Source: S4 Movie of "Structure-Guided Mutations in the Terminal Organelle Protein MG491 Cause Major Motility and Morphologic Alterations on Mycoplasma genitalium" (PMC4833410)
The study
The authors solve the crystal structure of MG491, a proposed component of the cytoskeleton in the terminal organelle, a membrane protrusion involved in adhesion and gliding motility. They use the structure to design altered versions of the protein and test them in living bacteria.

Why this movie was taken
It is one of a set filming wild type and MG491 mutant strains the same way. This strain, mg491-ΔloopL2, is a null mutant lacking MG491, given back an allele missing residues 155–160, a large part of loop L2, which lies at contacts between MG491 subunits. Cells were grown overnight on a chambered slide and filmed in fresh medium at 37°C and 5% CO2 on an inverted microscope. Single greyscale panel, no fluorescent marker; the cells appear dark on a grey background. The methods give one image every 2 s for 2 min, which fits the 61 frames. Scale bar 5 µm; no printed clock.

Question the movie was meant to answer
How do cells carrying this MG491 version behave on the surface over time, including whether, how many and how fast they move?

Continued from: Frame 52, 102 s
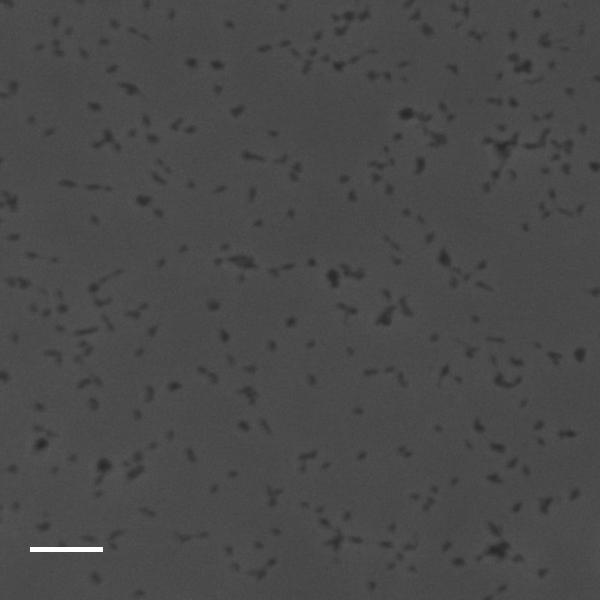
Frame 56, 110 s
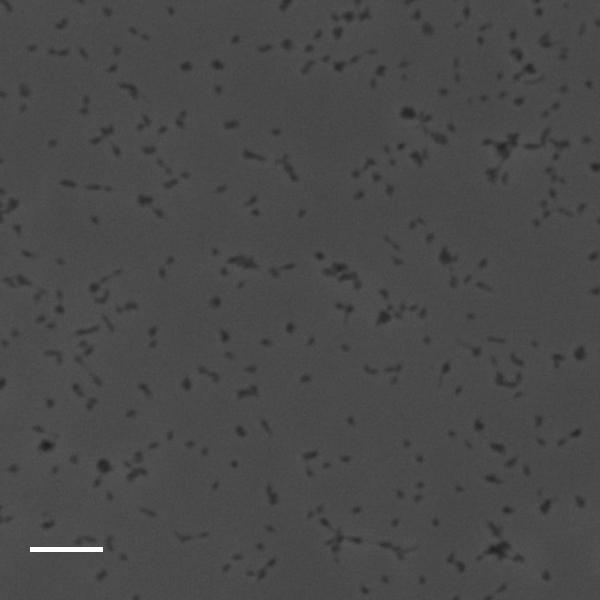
Circular gliding is now repeated many times over by individual cells. The cell beside the large, dark central body bends nearly another half circle anticlockwise as displayed, covering about 1.2 µm (0.14–0.15 µm/s). Followed without a break since 78 s, it has turned through more than two full circles on almost the same loop, 0.7 µm across. To its upper left, the slower looping cell does the same, adding about 180° over 1.1 µm. This repeatability fits organelles that hold a stable bend while transmitting force to the body, here with truncated MG491.

The dark body itself spreads into a string of several lobes. Below it, the elongated body left by the rearranged star-shaped group breaks into a row of small cells. Beside the thread-joined pair, the former beaded chain has come apart into separate small cells and the thin-tailed piece. All of this supports thick or rod-like bodies being clustered, overlapping cells.

Contacts also form: above, a touching pair swings into line with its neighbour, and two singles end side by side.

Near the left edge, what is probably the dumbbell widens to about 2.3 µm and its bridge is no longer evident, so it may have separated.

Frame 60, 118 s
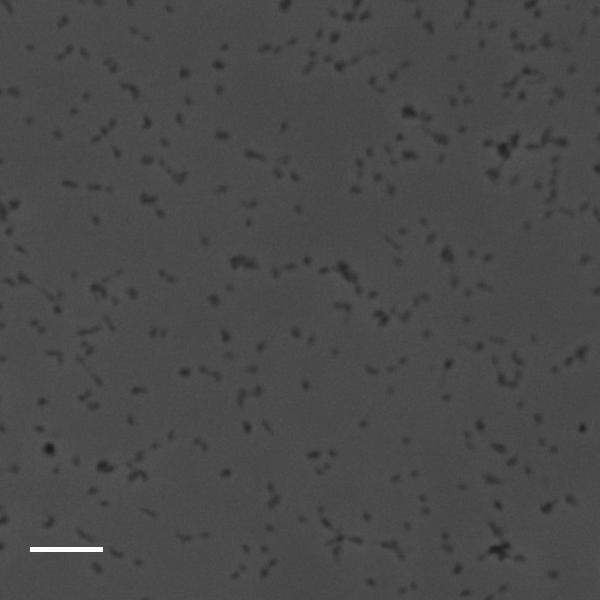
Circular gliding continues, but not in every circling cell. The cell beside the dark central string of lobes bends another 110–140° anticlockwise as displayed, covering about 1.2–1.3 µm (0.15 µm/s). Since 78 s it has turned about 2.6 circles; its earlier loops nearly overlay one another, and only now does the path widen and shift by about 0.4 µm. It therefore circles over the surface rather than spinning on one fixed point. To its upper left, the slower looper, after nearly two turns, slows from 112 s and stops, so thrust or grip can change within seconds in one cell.

Three other cells curve anticlockwise at 0.1–0.12 µm/s, including a thicker body to the lower left that swings its axis by about 90°, while many others turn clockwise. The organelles of moving cells probably remain bent and coupled to their bodies with truncated MG491.

Groups keep remodelling. The string crowds into a denser body, while the elongated body higher up breaks into separate small cells, as expected of touching neighbours. The large clumps and the branched, star-shaped group near the bottom hold still.

After nearly 2 min, the pace of moving cells has not visibly declined.

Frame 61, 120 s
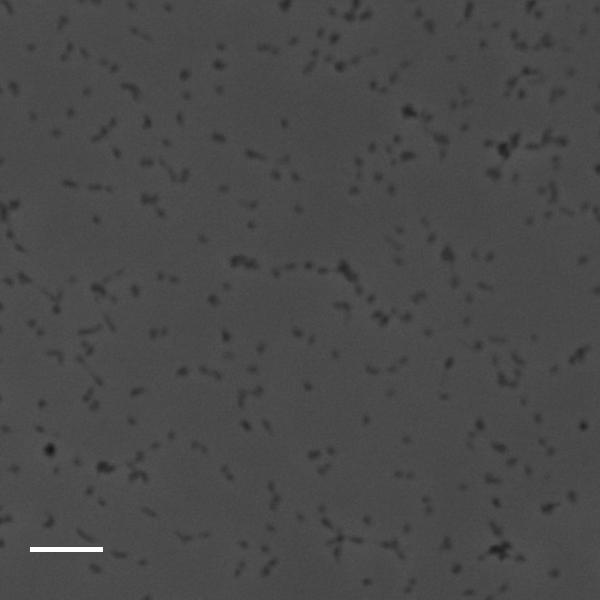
Gliding continues to the last image, with single steps as large as earlier ones. Toward the lower right, two singles approach from about 1.3 to 0.8 µm, each moving 0.2–0.3 µm in 2 s, or 0.1–0.15 µm/s. Left of the dark central string, the circling cell shifts about 0.35 µm on its widened loop. Contacts still turn over: a V-shaped group in the upper left opens into two cells, while a small cell reaches the body below the upper clump.

The large clumps and the star-shaped group near the bottom stay put, so their members are idle, firmly attached or pulling against one another. The thread-joined pair still shows its thread and unmoved lower member, its upper member now a thick body since the rod docked there.

Over 2 min, cells whose MG491 lacks most of loop L2 thus keep propulsion, steering and surface grip in many individuals. Gliding alone would not prove MG491 function, since detached organelles can glide without it (PMC4923136), but whole cell bodies are pulled along here. Probably the remaining MG491 contacts still hold enough organelles to their bodies. A partial defect in speed or motile fraction remains possible, and organelle structure is not resolved here.

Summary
*Mycoplasma genitalium* grips and glides with its terminal organelle. Adhesins hold the surface, and an internal core is thought to pull the cell body; from other work, MG491 and its counterpart P41 link that core to the body, and organelles lacking them occasionally detach and glide alone (PMC4923136). Here the only MG491 lacks most of loop L2, yet many whole cells glide from the first seconds, at about 0.12 µm/s on average, with no slowing by 120 s. One cell closes a full circle by 14 s and goes on circling to the end. Another, beside the dark central body, turns about 2.6 circles from 78 to 118 s on loops 0.7 µm across. Cells turn in either sense, about twice as often anticlockwise as clockwise as displayed. This suggests that organelles remain bent and coupled to the body. Gliding cells continually join and leave neighbours: a tight pair parts at 60 s, its rod docks on the thread-joined pair by 66 s, and the dark central body spreads into lobes by 110 s, so many thick bodies are probably clusters. The thread-joined pair's lower member, the star-shaped group near the bottom and the large clumps keep their places.

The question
The movie shows clearly that cells with this MG491 version adhere and glide; neighbours move in different directions while anchored groups stay, which rules out drift. Of the small bodies that can be tracked, 49% move in the first 40 s and 43% in the last 40 s, at a steady 0.12 µm/s. Measured the same way, the wild-type movie gives about 65% and 0.137 µm/s, and the strain with an intact copy restored about 61% and 0.132 µm/s; in the ΔNt movie no small tracked body moved. So this allele supports gliding well, with perhaps fewer and slightly slower movers. These are lower bounds on motile fraction, since clumps and frequent contacts hide cells (another study counted 94% motile wild-type cells at 0.15 µm/s, PMC2759538), and this field is more crowded. One field per strain cannot establish a defect. Moving bodies are no more skewed to tiny sizes than in wild type, so detached organelles are not evident, though organelles are not resolved.

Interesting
1. Each gliding cell keeps its own turning sense: it almost never changed between successive 10 s periods, although the population is mixed, about 2:1 anticlockwise here and near 1:1 in the wild-type movie. Cells here also turn more gently, about 10–11°/s against 17°/s. Probably each organelle has a lasting bend. I am confident of the persistence, less of the strain differences. Test by tracking many fields per strain and comparing each cell's curvature with its organelle's shape by correlative cryo-electron tomography.

2. Many of the persistently static bodies are thread-joined, elongated or branched. They may be dividing cells whose organelles oppose each other, or cells with idle motors; one circling cell also stopped after 112 s, so some static singles may have stalled. The association is uncounted and the cause is a guess. Test with a fluorescent organelle marker and movies spanning a division.

3. The dumbbell near the left edge lengthened by 86 s, paused with a faint bridge, and had probably parted by 110 s. Gliding may help daughters separate. Confidence is low, since touching cells look alike. Test with membrane and DNA dyes, and compare separation in non-motile mutants.

